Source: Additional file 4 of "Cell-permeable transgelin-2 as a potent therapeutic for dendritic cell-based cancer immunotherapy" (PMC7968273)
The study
The authors compare bone marrow-derived dendritic cells (BMDCs) from wild-type mice and from mice lacking the actin-binding protein transgelin-2 (Tagln2-/-), to test what this protein does in dendritic cell shape, movement and contact with T cells.

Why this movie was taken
It is one of four matching movies (wild-type or Tagln2-/-, without or with the chemokine CCL19). This one is wild-type with CCL19; the printed label reads "WT DCs on FN + CCL19". BMDCs, grown from mouse bone marrow with GM-CSF, were seeded on fibronectin (10 µg/mL) for 10 min at 37 °C, then filmed on an EVOS microscope with 5% CO2. CCL19 was at 200 ng/mL in the medium; no gradient or time of addition is described. Single panel, greyscale transmitted light, no fluorescent marker. The methods give one image every 10 s for up to 1 h; the printed clock runs from 00:00:00 to 01:00:10 over 292 frames, about 12 s per frame on average. No scale bar.

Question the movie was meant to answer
How do the shape, edges and position of wild-type dendritic cells on fibronectin behave over an hour with CCL19?

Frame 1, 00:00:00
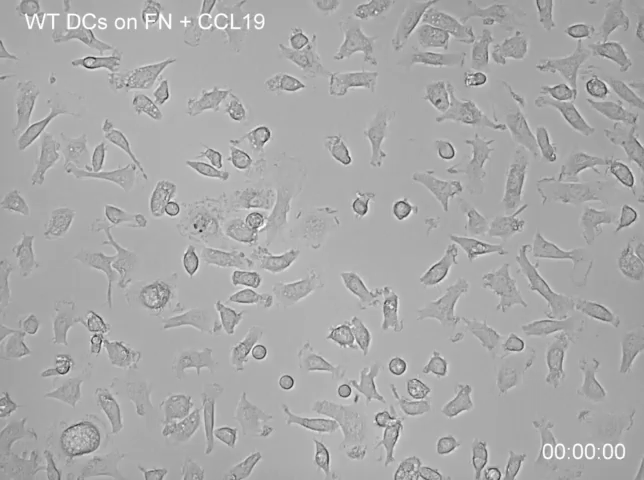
These wild-type dendritic cells crawl by coupling actin to adhesion: integrins grip the fibronectin, Arp2/3-driven actin polymerisation pushes out thin lamellipodia and ruffles, and myosin II contraction pulls up the rear. Transgelin-2 binds actin filaments, and in T cells it is known to stabilise them, so this movie gives the normal behaviour against which the knockout can be judged. CCL19 acts through CCR7, a receptor that rises as dendritic cells mature and guides them toward lymph nodes. With no gradient described, the chemokine would be expected to alter protrusion and speed more than to impose a shared direction.

Most cells have already attached and spread, and they are caught in mixed states. Many are elongated or spindle-shaped, some with a broad end opposite a narrow one that suggests front-rear polarity; others have several pointed or ragged processes. A few stay round and sharply outlined, so they are probably weakly attached, while some near the centre are spread so thin that their edges almost vanish. Their long axes share no obvious direction. This variety may reflect uneven maturation and the macrophage-like cells common in GM-CSF cultures. One still frame cannot show which cells are moving or whether CCL19 has acted yet.

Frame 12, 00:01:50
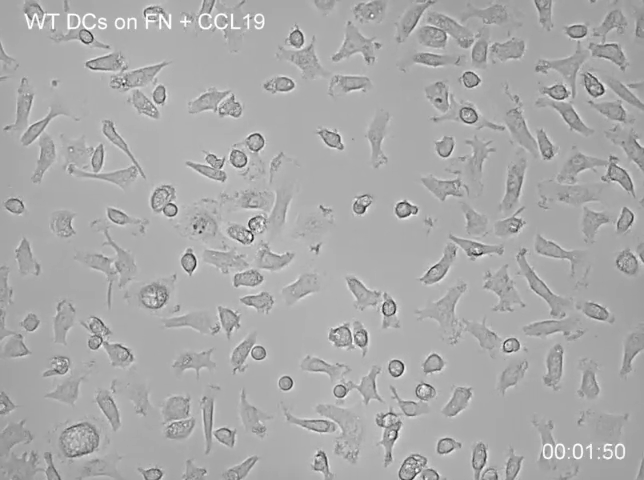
The cells remodel their edges within tens of seconds, while most cell bodies barely travel. This is what fast actin turnover over slower-changing adhesions would produce. Several cells that were angular or drawn out, including one near the left margin and a few in the lower right, pull into compact, sharply outlined ovals or rounds. Actomyosin tension there has probably outpaced their grip on fibronectin. One cell above the central group draws in its side process and rounds up, staying round.

In the centre, a flat cell touching a bright, round one contracts too. Within about a minute its body shrinks and bright, rounded knobs rise from it, and by 00:01:50 it is a compact, lobed body beside its neighbour, each with its own outline. Contraction of an ordinary spread cell can therefore make bright, rounded bodies here without uptake.

The very flat central cells stay anchored, but dark, ragged folds appear along their thin margins, probably ruffles where protruding membrane fails to adhere and lifts back. Long spindle cells hardly change, suggesting firmer attachment. A few small cells shift by part of a body length, in differing directions, consistent with chemokine lacking a gradient. Without a frame before CCL19, this activity cannot be credited to CCR7 rather than ordinary dendritic cell restlessness.

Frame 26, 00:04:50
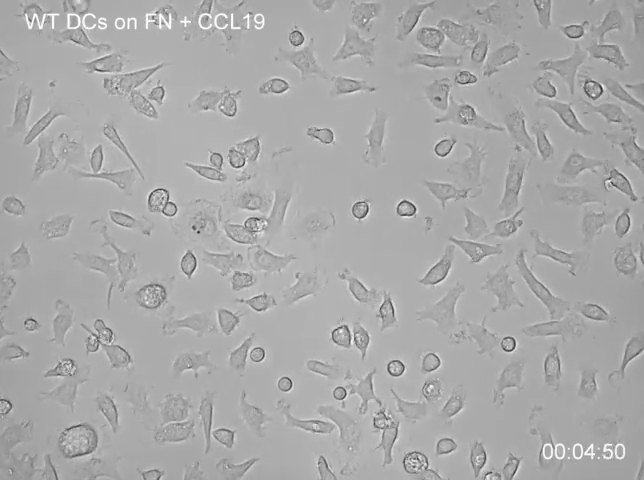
The cells are cycling between contraction and spreading, so rounding here is a reversible state rather than lost viability or detachment. The cell above the central group that had rounded up puts out small spikes after about a minute, then fans into a broad, angular shape against its neighbour. Actin-driven protrusion has probably found new integrin footholds there. The contracted central cell beside the bright, round one smooths into an oval by about 00:02:20 and then spreads flat again, its bright knobs gone. Below the central group, another cell extends a wide, thin lamella and keeps it.

A small cell to the right of this group shows a fuller crawling cycle: it stretches until it has a waist, then shortens as its rear catches up, for a net shift of roughly half a body length. Rear contraction by myosin II would fit. Most other cells barely travel.

The dark folds on the margins of the flat central cells fade within these minutes, consistent with ruffles that collapse or flatten, although a slight focus change could contribute. No shared direction has emerged.

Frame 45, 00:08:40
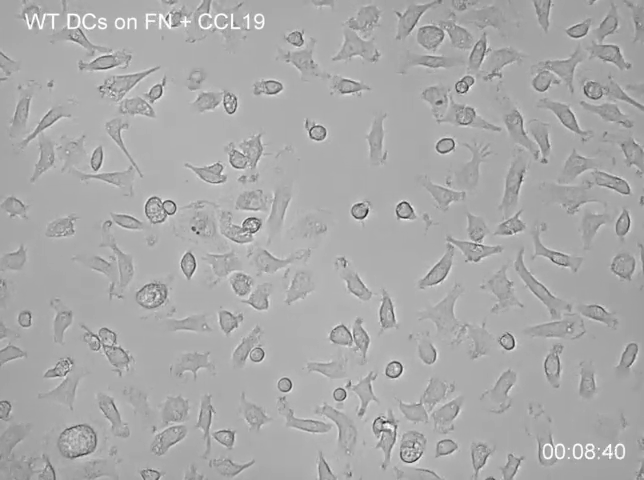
Polarisation, contraction and respreading continue out of step from cell to cell, so the population has no common response. The long spindle cell left of the central group, whose upper end was blunt, opens a fan-shaped lamella there within about two minutes while its thin tail stays put. Local Arp2/3-driven actin assembly would fit, with protrusion still uncoupled from rear release. My view that long spindles hardly change therefore needs softening.

Above and to the right of the central group, a cell with a ruffled end pulls in to a near-sphere over roughly two and a half minutes, then regrows a small side process. Near the right margin, a tailed cell shortens into an oval. Meanwhile, two rounded cells at the lower right flatten and spread, supporting reversible rounding. A large granular cell near the lower edge, ruffled at its margin, creeps inward by about half its diameter.

In the upper left, a pale, unfocused cell drifts in from about 00:06:30 and hovers over open ground, so not every cell has yet attached. A small round cell beside a spindle above the central group loses its separate outline as the two join into one lobed shape. Flattening or overlap seems likeliest; engulfment cannot be excluded in transmitted light. Net travel of attached cells remains small.

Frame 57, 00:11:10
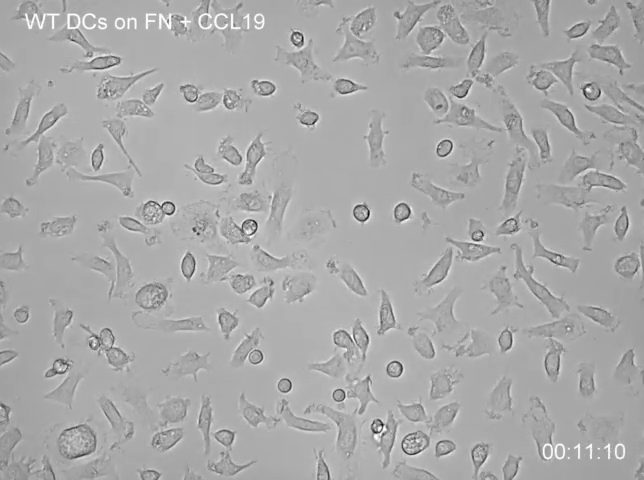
Some cells now turn protrusion into real displacement. The near-spherical cell above and to the right of the central group, which had regrown a side process, pushes its body into that process. It lengthens, narrows to a waist and then draws up its rear, shifting about one body length in two and a half minutes. Probably the process gripped fibronectin and became the front, while actomyosin contraction squeezed the body forward.

In the upper left, the drifting pale cell comes into focus by about 00:10:20 and puts out small ruffles, as expected when a cell from the medium makes its first adhesions.

Nearer the central group, the respread cell and its neighbour pull apart, one with a ruffled edge leading away from the contact, the other narrowing and keeping its spikes. The small cell that seemed to merge with a spindle regains its own outline, so my engulfment alternative now looks unlikely; they had only overlapped.

Marginal folds return on a flat central cell, supporting cyclic ruffling. Elsewhere, one cell sends out a long, thin lamella at the lower left, and an oval near the right margin fans out. Directions still differ, and most cells stay in place.

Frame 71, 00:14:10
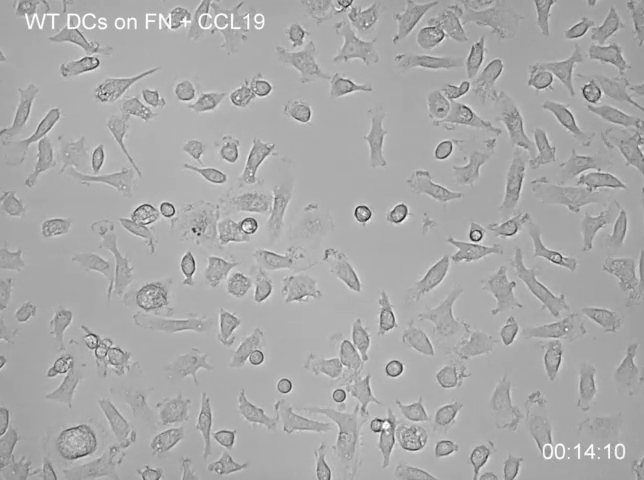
Contact with a neighbour does not fix a cell's state: cells meet, part and respread while each keeps its own cycle. The small cell that had overlapped the spindle above the central group slides free, tightens into a smooth oval for about a minute, then flattens into a ragged, angular shape. Loss of contact may briefly leave contraction dominant before new integrin footholds form. In the row above, a granular cell moves about half a body length to a rounder neighbour and stays against it.

One central cell touching a bright, round cell draws into a smooth, compact crescent, then spreads again within about two minutes. As it contracts, the round cell is distorted from about 00:12:40 into a teardrop with a bright bulge at the contact, and it is evenly round again by 00:13:40. The crescent is probably pulling on or tilting its partner; there is contact but no evident uptake.

An elongated cell near the left margin opens a thin fan at its lower end without moving its body, whereas one at the upper left pulls in its processes and shortens. Directions remain mixed, so CCL19 still shows no visible steering effect.

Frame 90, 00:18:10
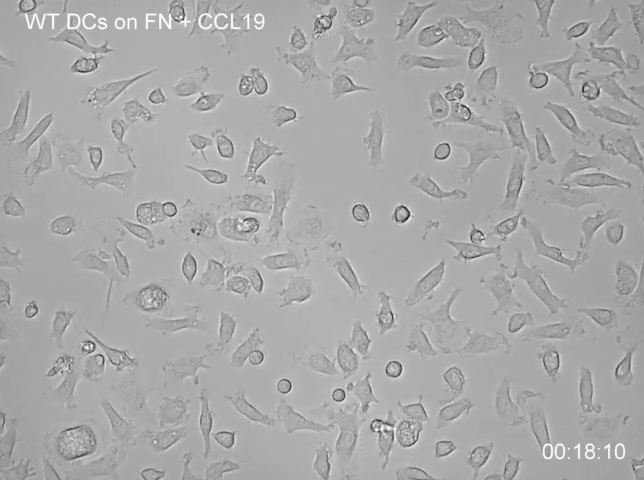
Contact now includes a possible attempt at uptake. The central cell touching the bright, round cell spreads beneath or around it, and from about 00:16:50 the round cell's crisp outline gives way to an irregular bright patch within the flat cell's border. My earlier reading of contact without evident uptake is therefore less secure. Early engulfment of a dying cell would fit, but so would overlap, and transmitted light cannot show membrane closure.

To the left, a granular round cell pushes a broad bulge toward a small round neighbour and meets it in under a minute, probably by local actin assembly.

In the upper left, the cell that came down from the medium flattens and opens a wide lamella, which it keeps. Landing, ruffling and spreading have taken it roughly ten minutes, so a rounded, drifting cell can still become a gripping one. Elsewhere the familiar cycle continues. A long-tailed cell in the upper left shortens its tail and rounds its body, suggesting rear adhesions are yielding to contraction. The near-round cell above the central group sends out a side process and shifts into it. In the lower-left cluster, one cell stretches into a long spindle. Directions remain mixed.

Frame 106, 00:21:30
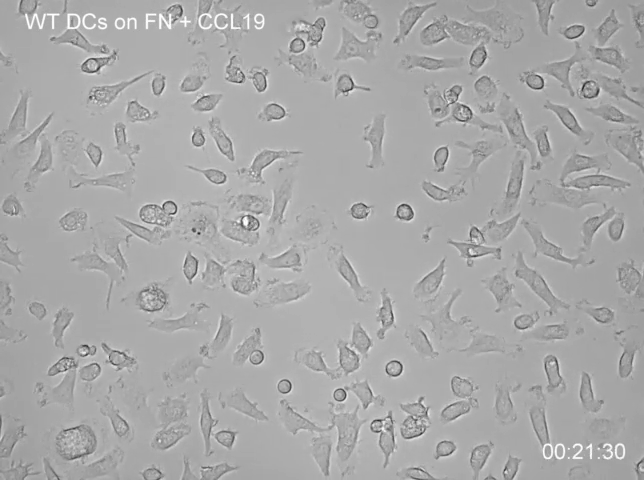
The cells keep alternating between gripping and contracting, and one possible uptake now looks less certain. By about 00:19:10 the bright, round cell on the flat central cell has regained a crisp, near-circular outline and keeps it. My suggestion of early engulfment is weakened: the round cell may simply lie over its neighbour, although an intact cell inside a phagosome could look similar. The granular cell's bulge likewise stays against its round partner without obscuring it.

Above the central group, one of two touching cells breaks into ruffles and edges away until a gap opens. To its right, an angular cell draws out a tail, shifts away from it and then retracts it, as expected when myosin II tension frees rear adhesions. A triangular cell below extends a long process sideways from about 00:20:20, probably establishing a new axis. The lower-left spindle pulls back into a short, ragged shape, so elongation is also reversible.

The large granular cell that has been creeping in from the lower edge reaches an angular neighbour by about 00:19:10 and partly overlaps it, the most persistent crawl so far. No shared direction emerges.

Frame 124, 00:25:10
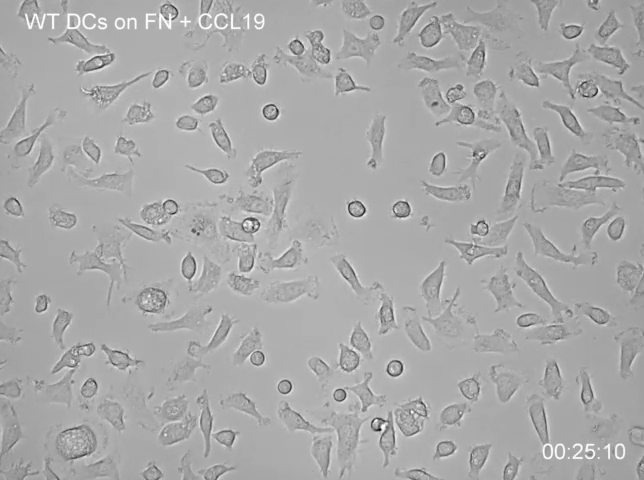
The cells can stabilise either side of the contraction-spreading cycle, and small advances continue without a common heading. The cell above the central group that had been using a side process loses its projections and by about 00:24:00 becomes a crisp sphere, staying so; cortical tension has probably outlasted its adhesions. In contrast, a rounded cell at the upper right flattens into an angular shape.

The small cell beside the spindle above the central group moves about one body length away, losing its smooth outline and flattening as it nears another cell, then becoming a compact oval. Above it, a thin fan lengthens until about 00:23:00 and is withdrawn with no advance of the body, as expected if its new adhesions failed to mature. The nearby granular cell rounds, then stretches back toward the neighbour it had left, so separation is reversible too.

Below the central group, two overlapping cells pull apart. The round cell on its flat neighbour stays crisp, leaving uptake unresolved.

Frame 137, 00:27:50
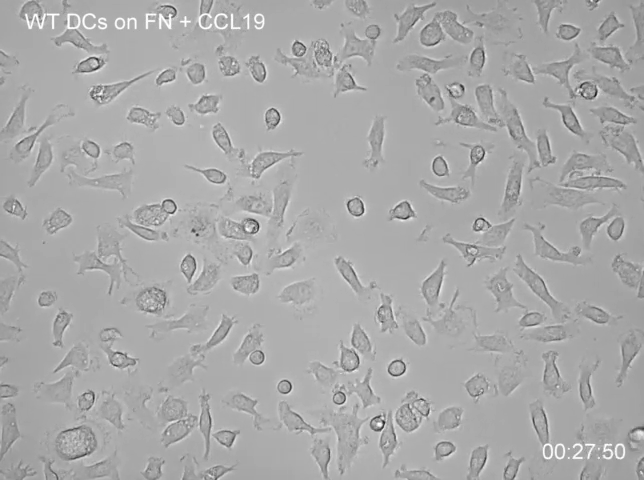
The cells can resume protrusion after a long rounded phase. The sphere above the central group, which had stayed smooth since 00:24:00, forms a small bulge on its lower side by about 00:27:00 and lengthens along that axis. To its right, another round cell flattens into a low triangle. A local weakening of cortical tension, or renewed adhesion, could start both changes; a bleb cannot be told from an actin-filled process here. Other cells go the opposite way: a broad, flat cell below the central group narrows to an oval, leaving faint thin margins.

The small cell bound for its granular neighbour advances part of a body length, turns ragged near 00:26:40, then compacts. The spindle above the central group keeps a new fan aimed at a neighbour while its body barely moves.

At the lower left, a bright, rounded cell comes off its elongated partner after 00:26:50, smears at 00:27:00 and is beside another cell by 00:27:20, out of focus above it. A body-length shift within 30 seconds, with a streaked, unfocused outline, means release and drift and not crawling. No shared heading appears.

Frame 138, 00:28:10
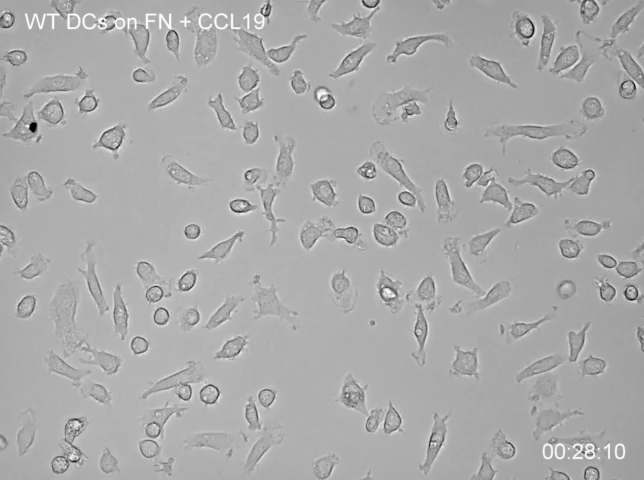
This frame interrupts the sequence and says nothing about the cells followed so far. Every cell and neighbour relationship is replaced within 20 seconds, which no crawling could do. The field matches, cell for cell, the frame at the same clock time in the companion movie printed "Tagln2 KO DCs on FN + CCL19", so the wild-type label printed here does not belong to these cells. They probably lack transgelin-2, although the caption listed for that companion movie says wild-type without CCL19, and this conflict leaves both genotype and chemokine uncertain. Most likely one movie's frame was inserted into the other when they were assembled.

Taken as a separate culture, these cells show much the same mix of states: spindles, ragged spread cells, a few thin lamellae and many smooth rounds or ovals, with no common long axis. Very flat cells seem fewer, but one field cannot show whether that reflects genotype or local variation. Several round cells touch or overlie spread ones, and one cell at the upper left holds a compact, very dark body, perhaps ingested debris or pigment. A single frame cannot show which cells are moving.

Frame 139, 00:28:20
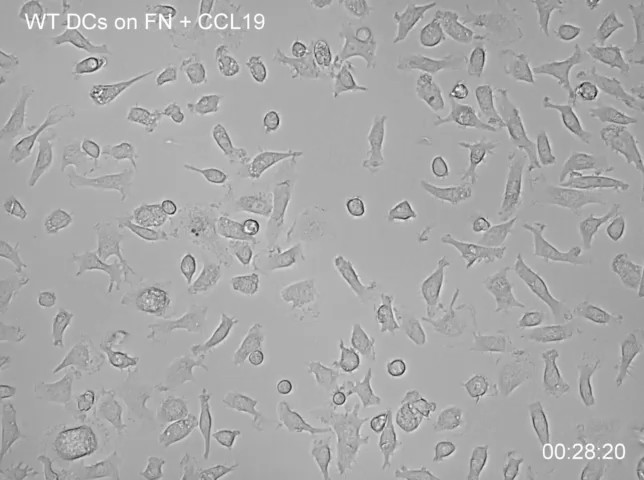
The original dendritic cells are back in the same places and shapes they held at 00:27:50, so they never left and only the single frame at 00:28:10 was foreign. Very flat cells with almost vanishing margins again fill the centre, a crisp, round cell rests against a neighbour there, and the cell above them still carries a small bulge on its lower side. The spindle with a ragged fan and the granular cell beside its small partner also match. Their histories therefore continue, with a gap of 30 seconds.

Contraction and adhesion have held these shapes across the gap, and the bulging cell is still only partly polarised. The round cell's outline remains sharp, so uptake is still unresolved. Long axes remain mixed, and so short an interval reveals little new movement.

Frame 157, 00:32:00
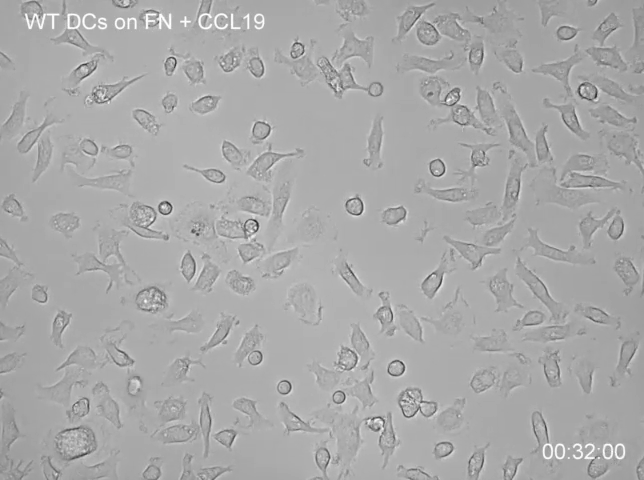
The cells carry on with detachment, contact and re-adhesion, on tracks that run continuously through the stray frame at 00:28:10. Above and to the right of the central group, a granular round cell lengthens from about 00:30:10 and moves roughly a body length onto its angular neighbour, becoming narrow and ragged, probably through actin-driven protrusion gripping that side. A pale, round cell that lay over an adjacent spread cell comes free and travels to the tip of the angular cell's process. Its soft outline and shape without a visible front suggest weak attachment or drift, not crawling.

The bulging sphere broadens by 00:29:00, then rounds again with fine edge spikes after only a small shift: adhesion failed to lock in polarity. The nearby spindle withdraws its fan, shortens and loses its neighbour. A gap also opens between the granular cell and its small, round partner. These partings show how reversible contacts are. At lower centre, the large granular cell and its overlapping neighbour separate into two bodies joined by a narrow neck. Uptake remains unresolved, and no common heading appears.

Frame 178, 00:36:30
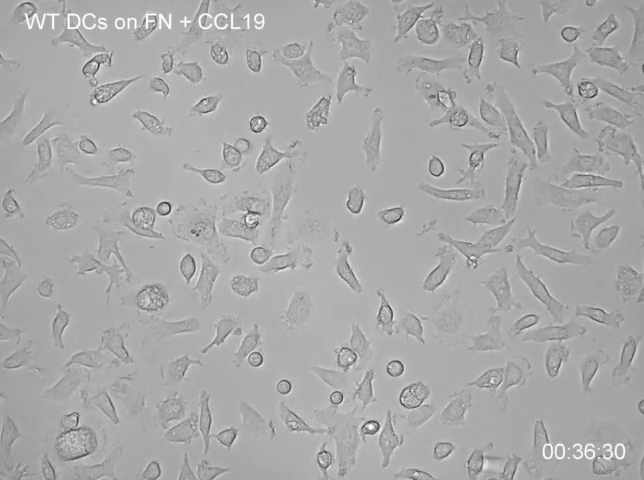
The cells separate into those gripping fibronectin and those barely attached, and the pale, round cell now shows the difference clearly. It leaves the angular cell's process and travels several body lengths, passing the sphere above the central group and reaching an oval cell below it by 00:36:30. It smears in some exposures and shows no front, which strengthens the case for drift over crawling.

The granular cell that had moved onto the angular neighbour bunches into two lobes by 00:34:10, then pulls its ragged body away over about two minutes while a small knob lags at the contact, and is clear by 00:36:30. A dragged, tethered rear is what active crawling would leave, and contact again proves reversible. The sphere loses its spikes and tightens, while an angular cell just below the central group rounds by 00:34:10 and stays round, as if contraction has outlasted adhesion. The round cell to the right of the group does the opposite, lengthening after about 00:35:00. At lower centre, the large granular cell rounds up by 00:34:00 while the neighbour joined to it flattens into a thin, elongated shape.

The suspected uptake partner becomes irregular and bright again after 00:34:10, while dark folds form on the adjacent flat cell. Since this cell recovered its outline before, engulfment remains unproven. No common heading appears.

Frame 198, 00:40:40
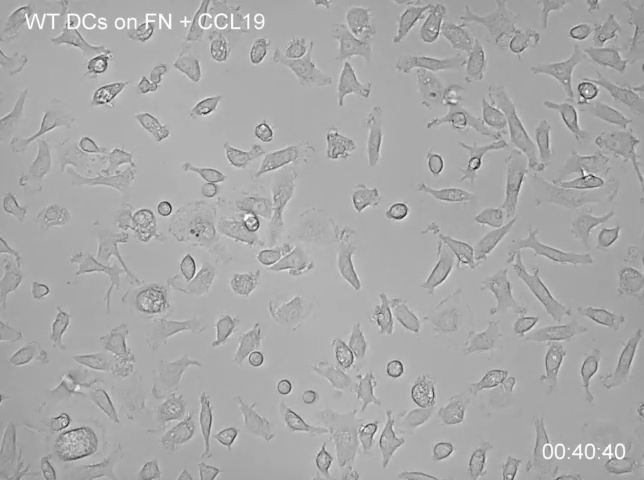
The cells repeat the split between gripping and drifting, now with clearer consequences at contacts. The pale, round cell blurs free of the oval cell below the sphere, then settles beside the short-tailed cell near the central group by about 00:38:30 and stays near or against it. The oval it left becomes triangular and extends a process toward its ruffled neighbour. Freed contact area may have favoured new actin-driven adhesion, but coincidence is possible.

The granular crawler draws out to a waist near 00:37:50, then spreads into a broad, ragged triangle, as if its new front gripped before the rear gathered in. The sphere regrows small projections from about 00:38:30 and becomes lobed, but barely travels. In the upper left, a small cell smears across to another, goes bright and out of focus above it near 00:39:10, then settles beside it, so it is probably only loosely attached. At lower centre, one small, smooth, round cell that had held its place until now slips off by more than its own diameter, so a fixed position had not meant firm adhesion.

The suspected uptake partner shows a round rim, but a bright patch still caps one side of it at 00:40:40. Overlap and engulfment both remain possible. Headings remain mixed.

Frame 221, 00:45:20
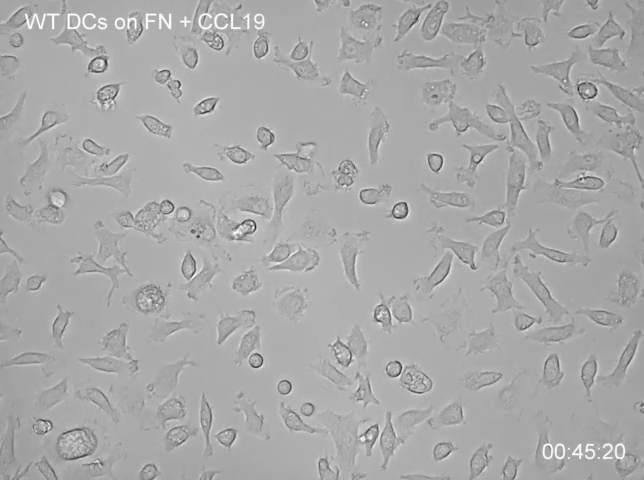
The loosely attached cells are carried further while gripping cells keep remodelling in place. One out-of-focus cell leaves the spread cells right of centre, crosses open ground over several body lengths, smearing at times, and by 00:45:20 overlies the ruffled flat-edged cell. Drift in the medium fits better than crawling. The pale, round cell also leaves the short-tailed cell and settles over the margin of a flat central cell. The small, round cell that had slipped at lower centre moves again, smearing near 00:41:10.

The granular crawler narrows by 00:42:20, stretches, then bunches into a lobed body about one length from its start. Contraction probably gathered the rear, though the lobes could be blebs. At lower centre, the large granular cell comes up against a stationary round cell, having covered about three of its own diameters since 00:04:50. The granular cell left of the central group, long rounded, spreads into a ragged shape. The triangular cell retracts its process and becomes a ragged oval. Two small cells at the upper left stretch apart by 00:42:20, then rejoin.

Beside the suspected uptake partner a bright patch grows from 00:42:50 into an elongated, two-lobed shape. The underlying cell may be contracting beneath it, or the partner deforming; engulfment remains unproven. Headings stay mixed.

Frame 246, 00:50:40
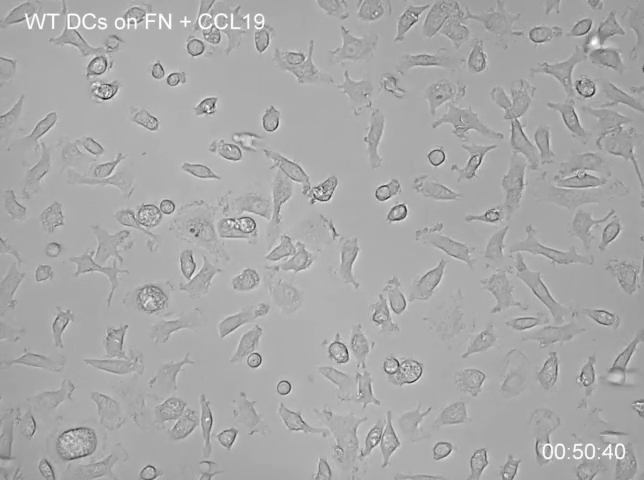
The adherent cells keep converting protrusion into contact. Above the central group, the ruffled flat-edged cell lengthens into a spindle, with thin membrane spread ahead of its lower end. The lobed granular crawler sends a ragged process toward it from about 00:47:50, touches that end by 00:49:00, then gathers its body against it. Its lobes were therefore transient, and actin-driven protrusion followed by rear contraction would fit.

Elsewhere contraction dominates: the granular cell left of the central group tightens into a sphere after 00:47:50, and a large granular cell at lower centre indents, then rounds against its small partner.

The pale, round cell leaves the flat central cell and passes below the granular sphere, while the out-of-focus cell over the spindle shifts and smears near its upper end, again suggesting loose attachment.

The suspected uptake pair now shows two bright, rounded bodies within one compact border. That revives engulfment as a possibility, but a contracted cell beneath its partner could look the same. No shared heading appears.

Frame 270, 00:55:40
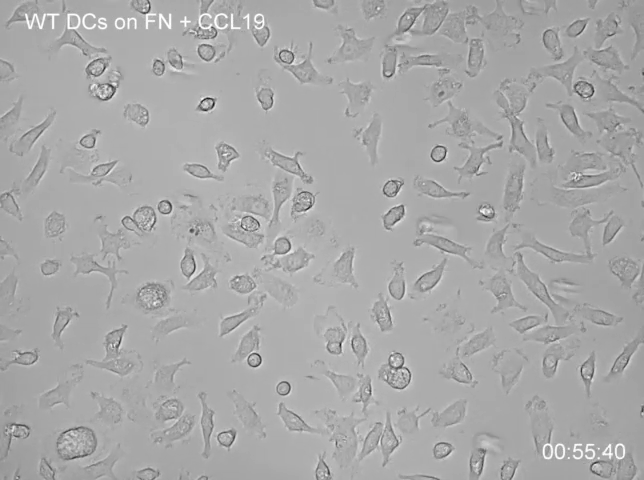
The cells keep cycling between grip and contraction, and the suspected uptake now looks more like overlap. The two bright bodies seen at 00:50:40 resolve by 00:55:40 into one crisp, round cell above a flattened neighbour; probably that neighbour had contracted beneath it and has now respread. This weakens the engulfment reading, though membrane closure cannot be tested here.

Once its out-of-focus companion leaves, the oval cell above the central group becomes angular by 00:54:50, but coincidence is possible. The granular crawler draws into a smoother, rounder body near the spindle's lower end. Right of the central group, a spindle opens a broad, thin lamella with little body travel, as local actin assembly would produce. Farther right, a tailed cell withdraws its tail and rounds after 00:54:50, suggesting its rear adhesions let go.

The pale, round cell drifts out at the left by 00:54:00, while bright, unfocused cells cross the right side between frames. These fast moves should not be counted as migration. Gripping cells show no shared heading.

